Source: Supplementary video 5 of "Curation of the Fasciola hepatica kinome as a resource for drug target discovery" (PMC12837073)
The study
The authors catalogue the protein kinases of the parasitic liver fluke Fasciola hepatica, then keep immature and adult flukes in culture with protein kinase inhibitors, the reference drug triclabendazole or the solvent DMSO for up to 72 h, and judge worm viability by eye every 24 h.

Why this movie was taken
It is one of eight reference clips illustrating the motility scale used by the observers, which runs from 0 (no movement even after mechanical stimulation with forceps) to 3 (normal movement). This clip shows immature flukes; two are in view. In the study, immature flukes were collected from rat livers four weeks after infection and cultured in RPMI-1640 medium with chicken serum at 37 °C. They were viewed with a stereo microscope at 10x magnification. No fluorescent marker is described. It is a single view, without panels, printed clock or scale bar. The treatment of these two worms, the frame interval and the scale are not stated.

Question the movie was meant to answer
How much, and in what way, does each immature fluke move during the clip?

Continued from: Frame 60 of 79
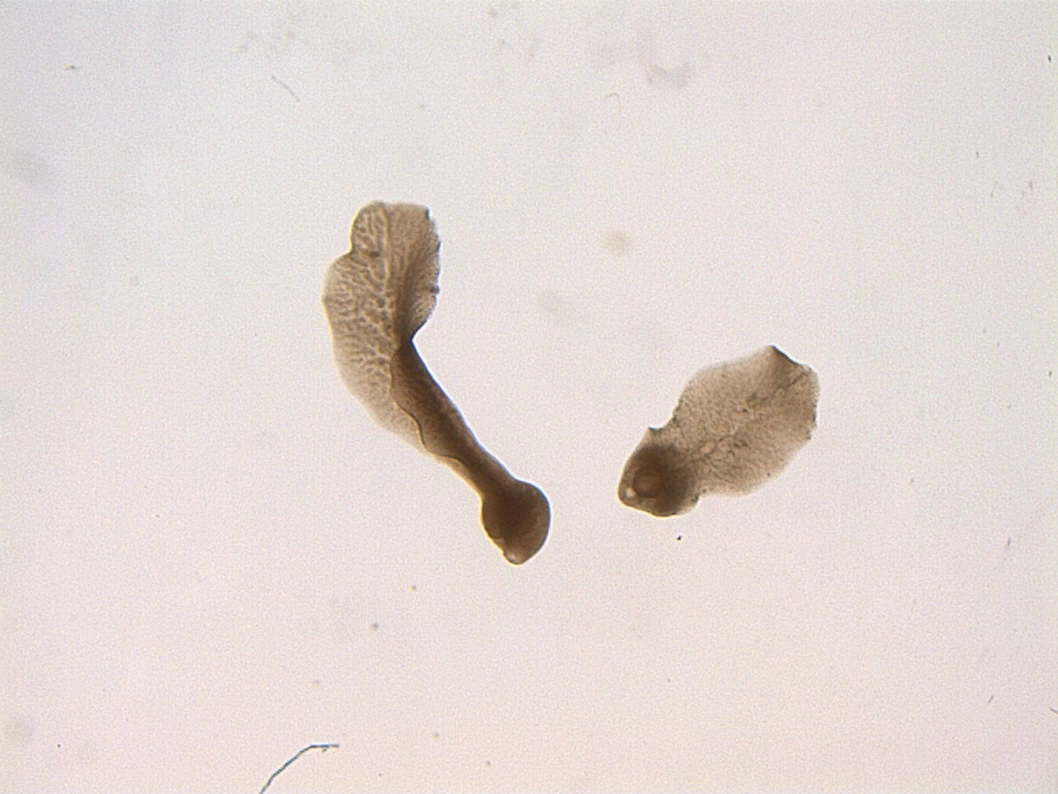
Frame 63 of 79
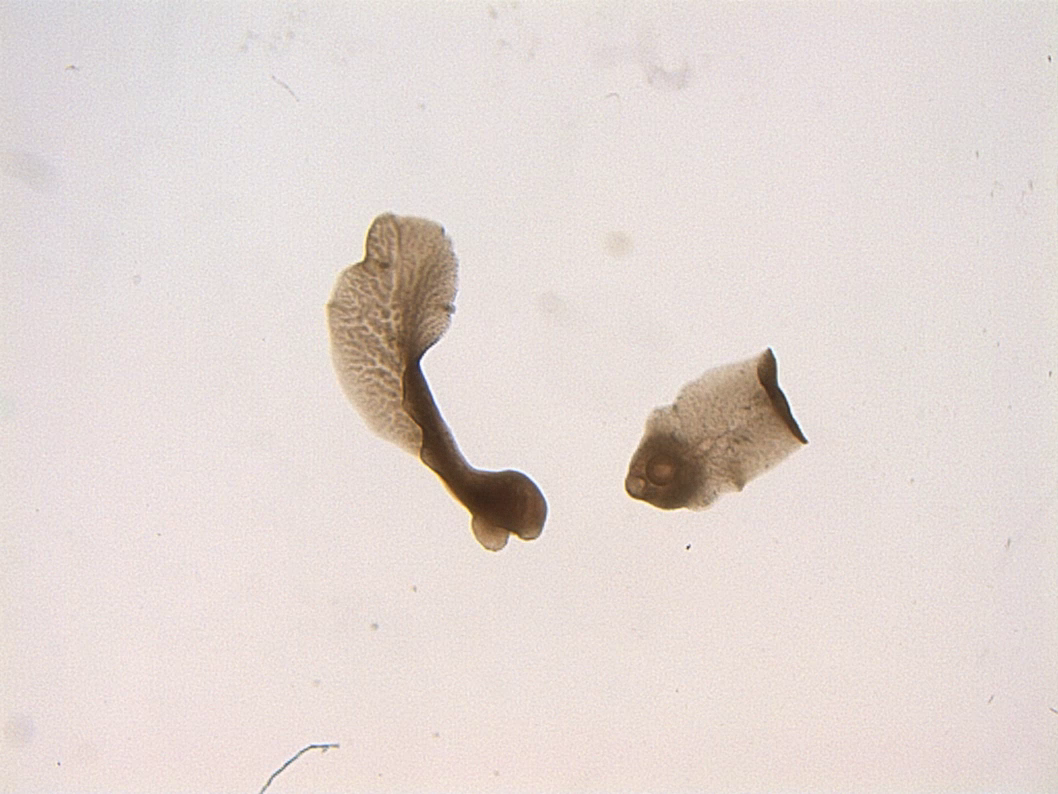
The smaller fluke folds its rear end over, its fastest change so far. Its hind margin first draws inward slightly, then within one frame step flips into a dense, straight-edged ridge across the full width of the body. Muscle along one face probably shortens and rolls the thin edge over, doubling the tissue. This repeats the rear fold seen earlier, so that fold is a reversible posture rather than permanent damage. At the front, its shoulder notch smooths out and both suckers become clearer as the forebody turns its face further into view. The head and ventral sucker are also drawn back toward the rear, so the worm shortens from both ends.

The larger fluke's club-shaped head splits into two lobes, as a pale lobe bulges progressively from its side beside the dense knob. It may be the ventral sucker or a fold turning into profile. The neck bends and the worm shortens from both ends, probably by longitudinal contraction. Its hindbody works in the opposite way, spreading its inner margin and exposing more gut branches, so its regions remain independently active. Neither worm clearly crawls.

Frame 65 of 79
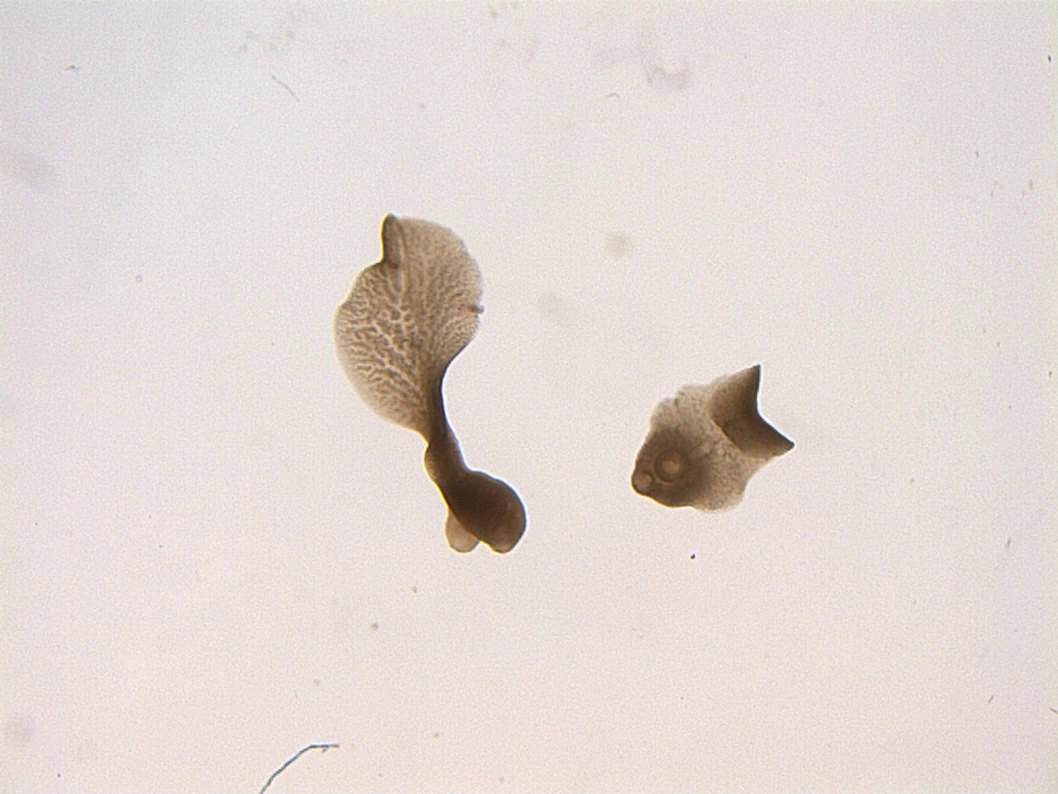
The smaller fluke keeps rolling its hind end over itself. The narrow ridge grows steadily into a broad dense flap that advances across the hindbody, while the centre of the new rear edge is drawn forward and leaves two pointed corners. Longitudinal fibres on one face probably shorten most near the midline, so much of the apparent shortening is doubled tissue. Both suckers stay exposed, so this is mainly a hindbody action.

The larger fluke twists about its midbody. The overlapping flank draws back into a narrow, dense waist as the inner rear margin fans out and spreads the gut branches, probably through local muscle relaxation and untwisting, while the outer rear corner folds into a thick ridge. The head swings toward the worm's outer side, and late in the interval a rounded bulge appears behind it, either a contraction fold or the ventral sucker in profile. The pale lobe persists, its identity still unresolved. Opposite ends remain independently active without clear crawling.

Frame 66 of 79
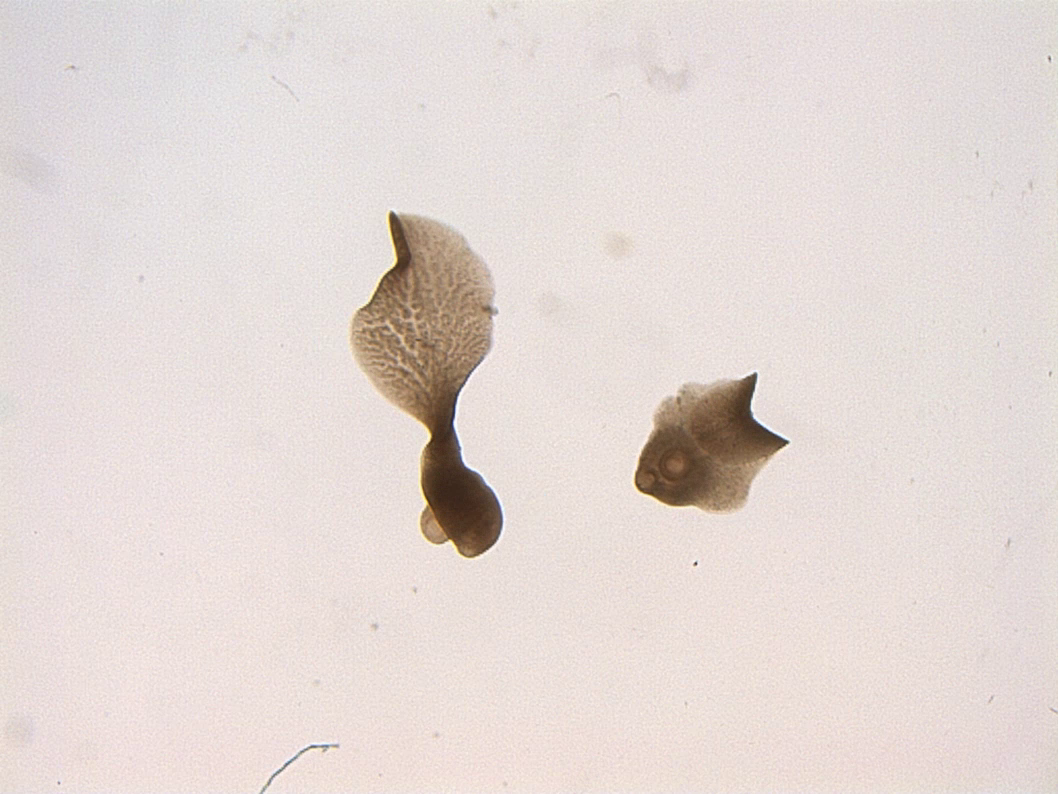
The smaller fluke pushes its hind flap further over its own back or belly: the free edge advances almost to the ventral sucker, while the two rear corners draw in only slightly. The flap is also paler than before except near the rear edge, so the folded tissue is probably spreading into a thinner sheet as muscle along one face keeps bending it. Both suckers stay exposed and nearly in place, and the shoulder margin crinkles beside the advancing flap.

The larger fluke straightens at its waist. Its head swings back into line as its hindbody shifts the other way, and the long, dense waist shortens to a tight pinch, probably by untwisting with local circular contraction. The bulge behind the head merges into a thicker club, which favours a transient contraction fold. The pale lobe now looks round and rimmed, making the ventral sucker in profile more likely. The hindbody lies flatter, its gut branches spread more evenly, while its rear corner folds into a narrower ridge.

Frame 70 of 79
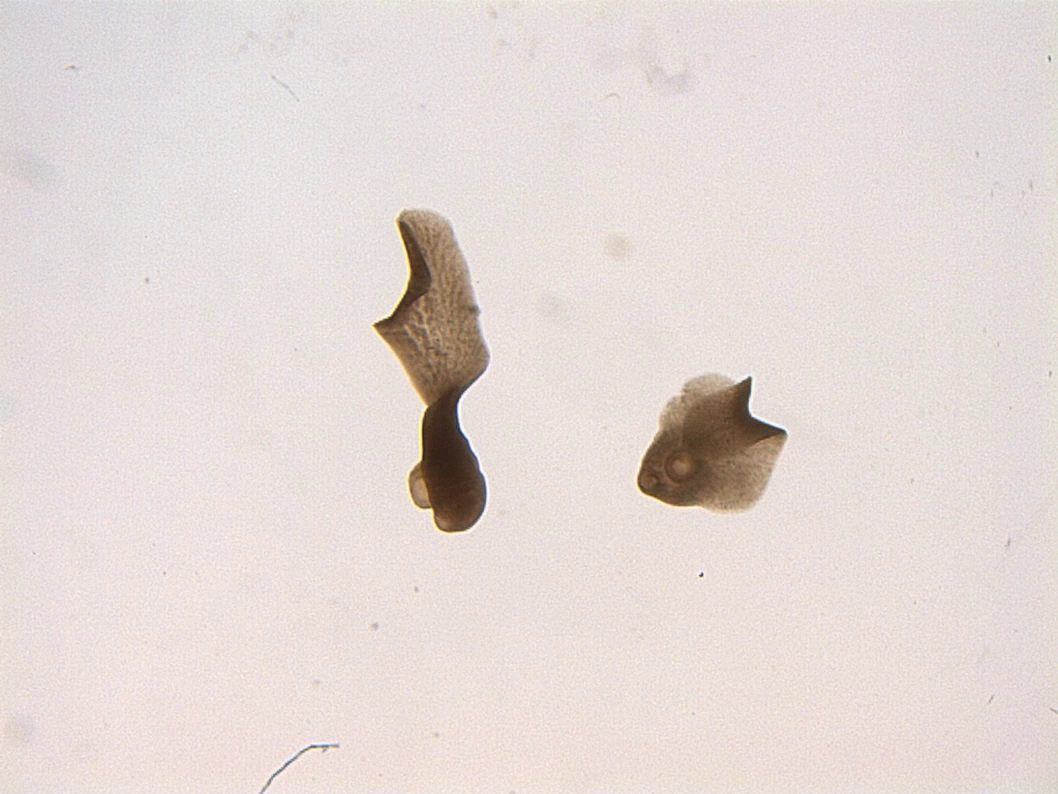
The larger fluke folds its hindbody lengthwise, turning a broad leaf into a narrow strip. The dense ridge at its outer rear corner widens and runs further forward, ending at a new sharp point, while the opposite margin straightens and the gut branches crowd together. Circular or diagonal fibres probably draw the sides inward as muscle along one face rolls the edge over, so part of the narrowing is doubled tissue. The waist pinch moves rearward, and the forebody behind it becomes a slimmer, slightly longer dense column, consistent with circular squeezing spreading backward. The head is pulled toward the hindbody, so the whole worm shortens. The rimmed pale lobe travels with the forebody, which still fits the ventral sucker in profile.

The smaller fluke narrows and darkens its hind flap, reversing the earlier thinning, as the rear corners draw together. Its side margins fan out thin and rounded beside the flap, probably through local relaxation, while its ventral sucker barely moves.

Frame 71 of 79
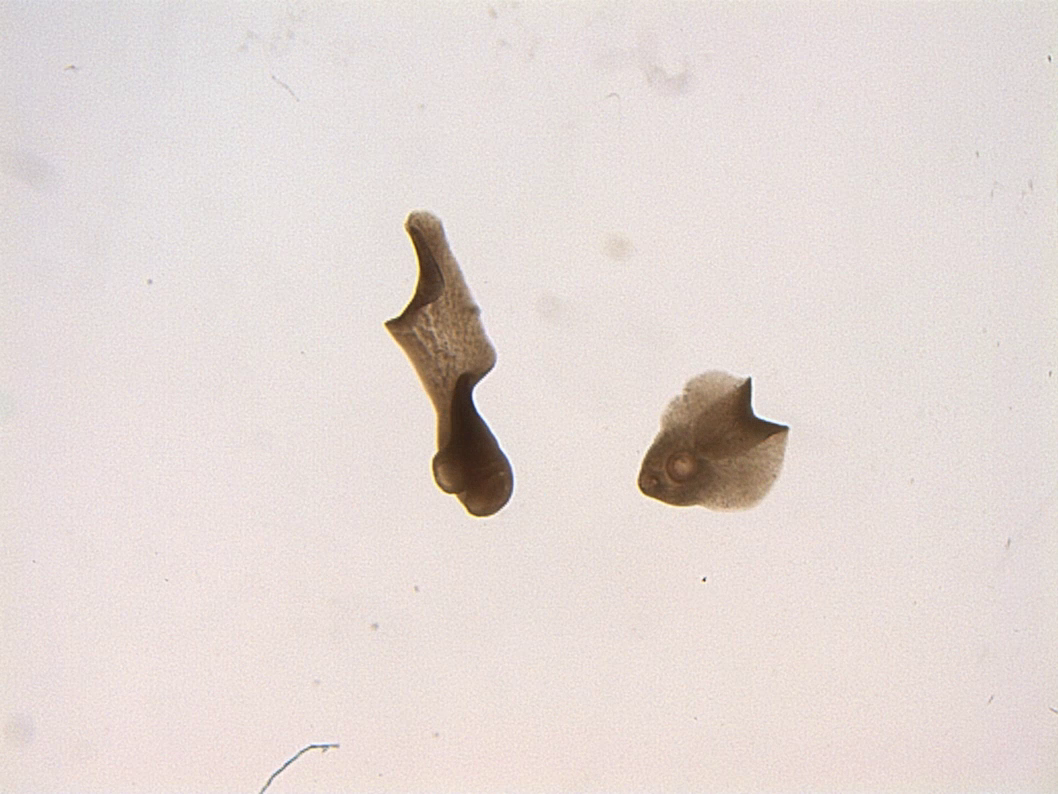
The larger fluke keeps rolling its hindbody into a strip while it untwists at the waist. Its rear end narrows sharply beside the persistent dense ridge, probably because circular or diagonal fibres draw the thin margin inward while the edge stays rolled.

At the waist, the dense band that spanned the whole body now covers only one side, and paler flank tissue runs forward to the rimmed lobe. Much of the earlier density was therefore probably overlap or twist, so my reading of a backward-spreading circular squeeze was too strong. The forebody swings toward the smaller worm and shortens into a broader club, consistent with longitudinal contraction. The lobe turns from the profile onto the forebody's face, showing more of its rounded rim, which fits the ventral sucker rotating into view.

The smaller fluke mainly holds its hind fold, its thin side margins rounding slightly while both suckers stay in place. Loose specks drift only slightly, so the larger fluke's swing is mostly its own bending.

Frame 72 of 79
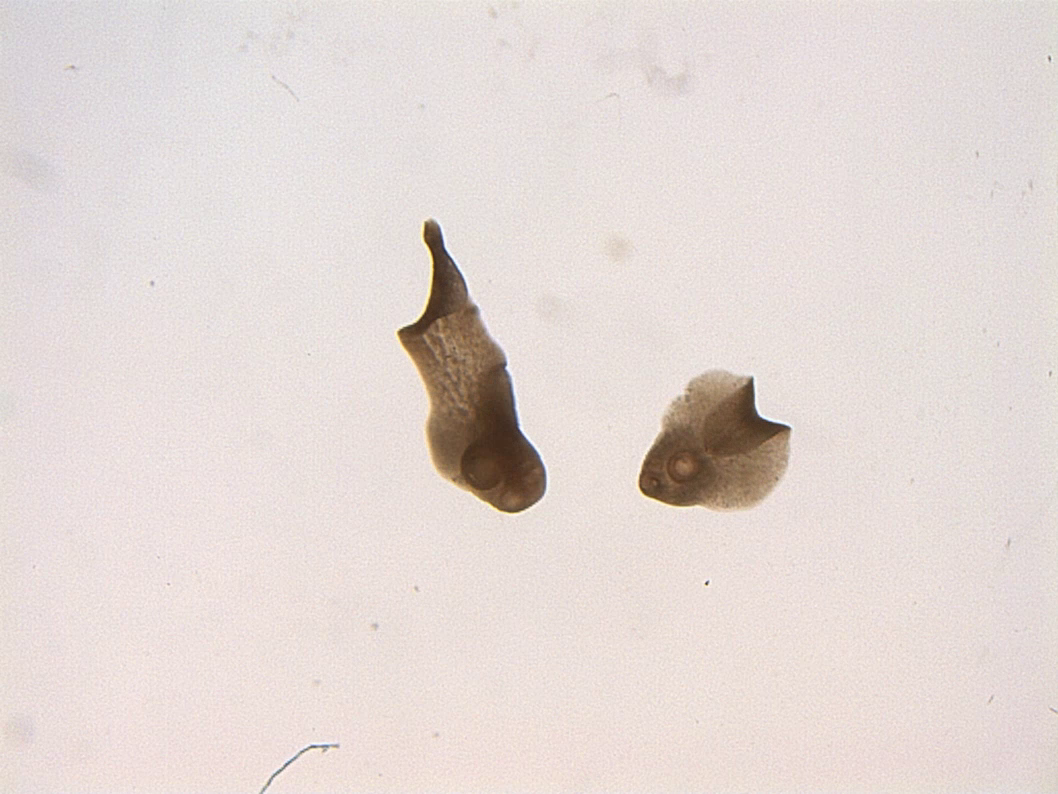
The larger fluke completes the untwisting of its forebody and turns a sucker-bearing face into view. The rimmed lobe now lies within the body outline as a round disc with a dense rim, and a paler spot, probably the oral sucker, shows near the blunt head tip. This strongly supports reading the lobe as the ventral sucker. Thin flank tissue fans out beside it and the narrow waist disappears, so the pinch I attributed partly to circular contraction was probably mostly twisting and overlap. The remaining dense strip along the opposite side is probably flank still folded over.

Its rear end does the reverse, drawing into a slender, dense tail as the rolled edge spreads across the whole width, probably through circular or diagonal contraction with continued folding. The front swings further toward the smaller worm, well beyond the slight drift of nearby specks.

The smaller fluke begins to let its hind fold go: the flap's free edge draws back slightly from the ventral sucker and becomes sharper, while both suckers barely move. The muscle holding the fold is probably starting to relax.

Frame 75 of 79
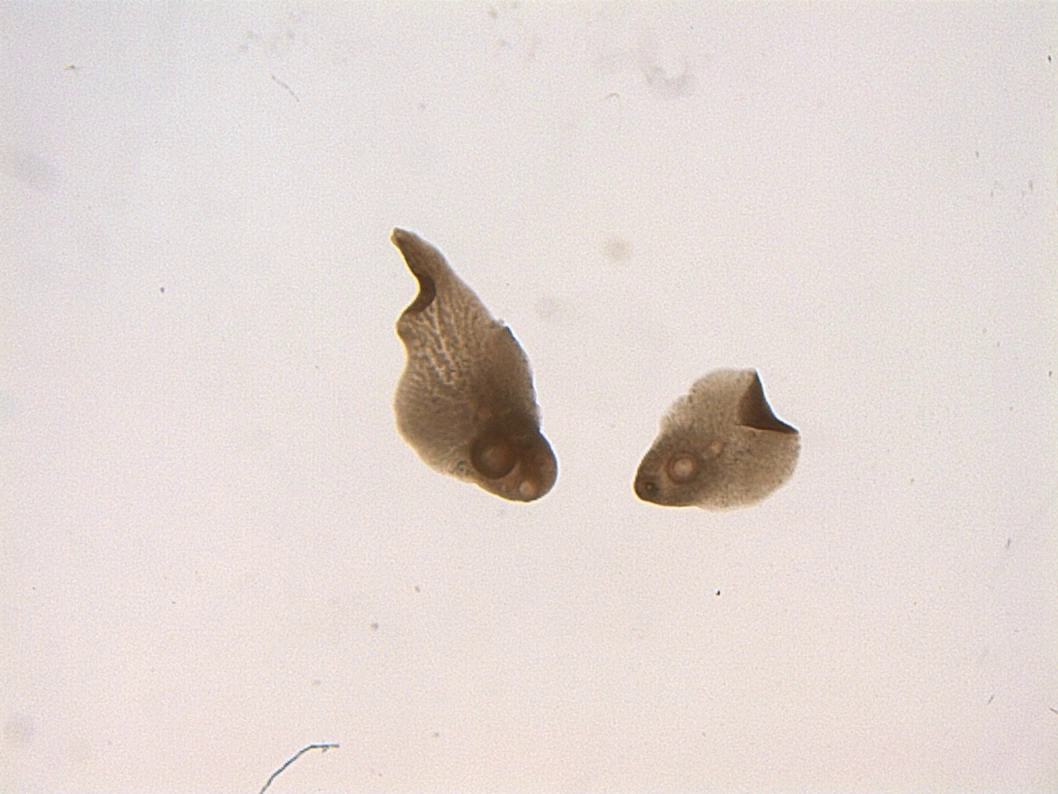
Both flukes are now undoing their folds, probably by relaxing the muscle on the folded face while the opposing fibres flatten the body. The larger worm opens from front to rear: the dense strip along its flank first spreads into a thin, rounded margin, then the hindbody unrolls, fastest at the end. Its slender dark tail becomes a paler taper continuous with the leaf-shaped body, leaving only a dense curl in a side notch. My earlier reading therefore gave circular contraction too much weight: much of the tail's narrowness was folding. The head stays short and nearly still, with both suckers in view.

The smaller fluke keeps drawing its hind flap back from the ventral sucker, leaving a small dense triangle between the rear corners. This exposes again the pale oval on the midline just behind the sucker that was visible before the flap covered it, perhaps developing reproductive tissue, though the frames cannot identify it. Its suckers barely move, so both worms now work mainly behind the head, without crawling.

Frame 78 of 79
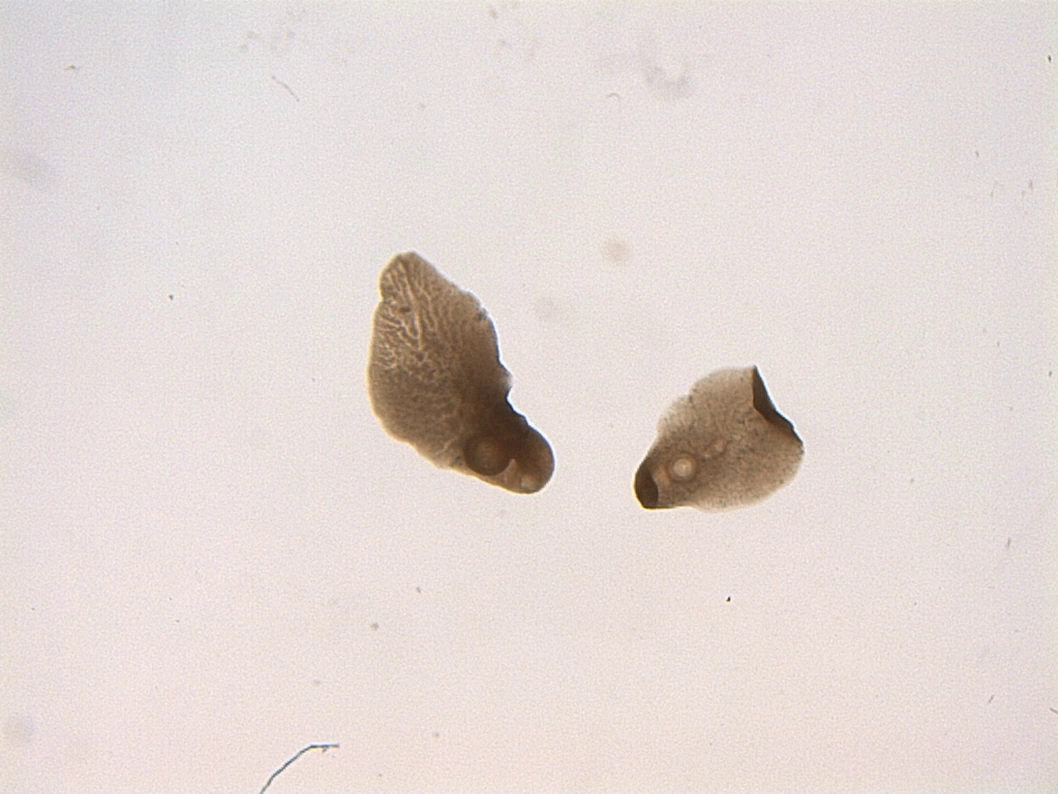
The larger fluke finishes unrolling its hindbody while tightening the flank behind its head. The dense curl in the side notch opens slowly, then fast midway through the interval, leaving a thin, blunt rear with gut branches exposed almost to its end. The remaining taper was therefore largely folded margin too. On the opposite flank, the tissue becomes denser and a jagged notch deepens, probably through one-sided longitudinal contraction or a new fold. The hindbody swings away from the smaller worm while the head and suckers barely move. Nearby specks drift the other way, so fluid flow does not explain the swing.

The smaller fluke shifts its activity forward again. Its tip darkens, then folds into a sharp-edged cap that hides the oral sucker, repeating the head curl seen early in the clip. Its rear triangle keeps narrowing as that fold opens, and the ventral sucker stays put. Late in the clip, both worms can still fold and unfold separate regions, without crawling.

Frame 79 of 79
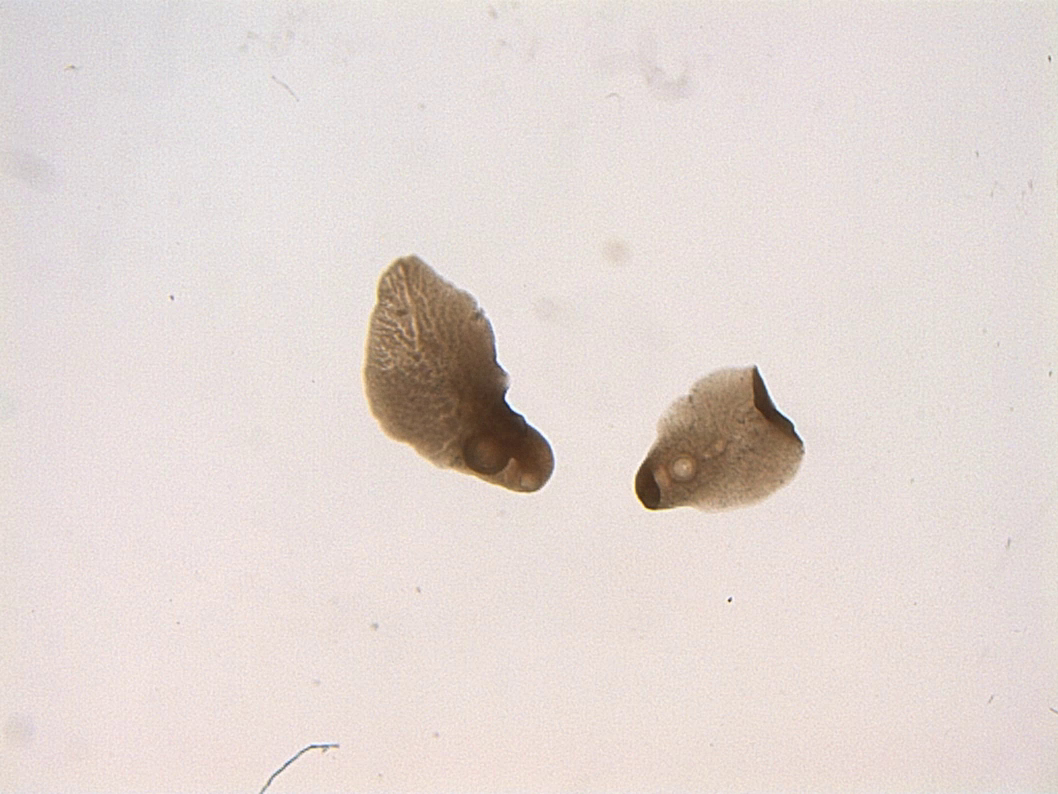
The larger fluke slightly extends the hindbody swing already under way, while the smaller fluke essentially holds its posture. In the larger worm, the hindbody moves a little further from its neighbour and its rear tip draws in slightly. The shallow indentation where the dense curl had been becomes smoother, probably as the last of that folded margin relaxes flat. The head and both suckers stay nearly in place, and the dense, notched flank behind the head persists, consistent with sustained one-sided contraction or a fold still held there. The smaller worm keeps its capped tip and narrow rear fold.

So little change over a single frame step is a brief hold, not loss of motility. Across the clip, both worms repeatedly reach, curl, fold and unfold, with larger excursions in the bigger one. The smaller worm ends in almost its starting outline, but about a sixth of its starting length further back, so its cycle of extending and shortening did shift it slightly, tail first. Their muscles clearly still work, probably under nervous control, but the treatment cannot be read from the movie.

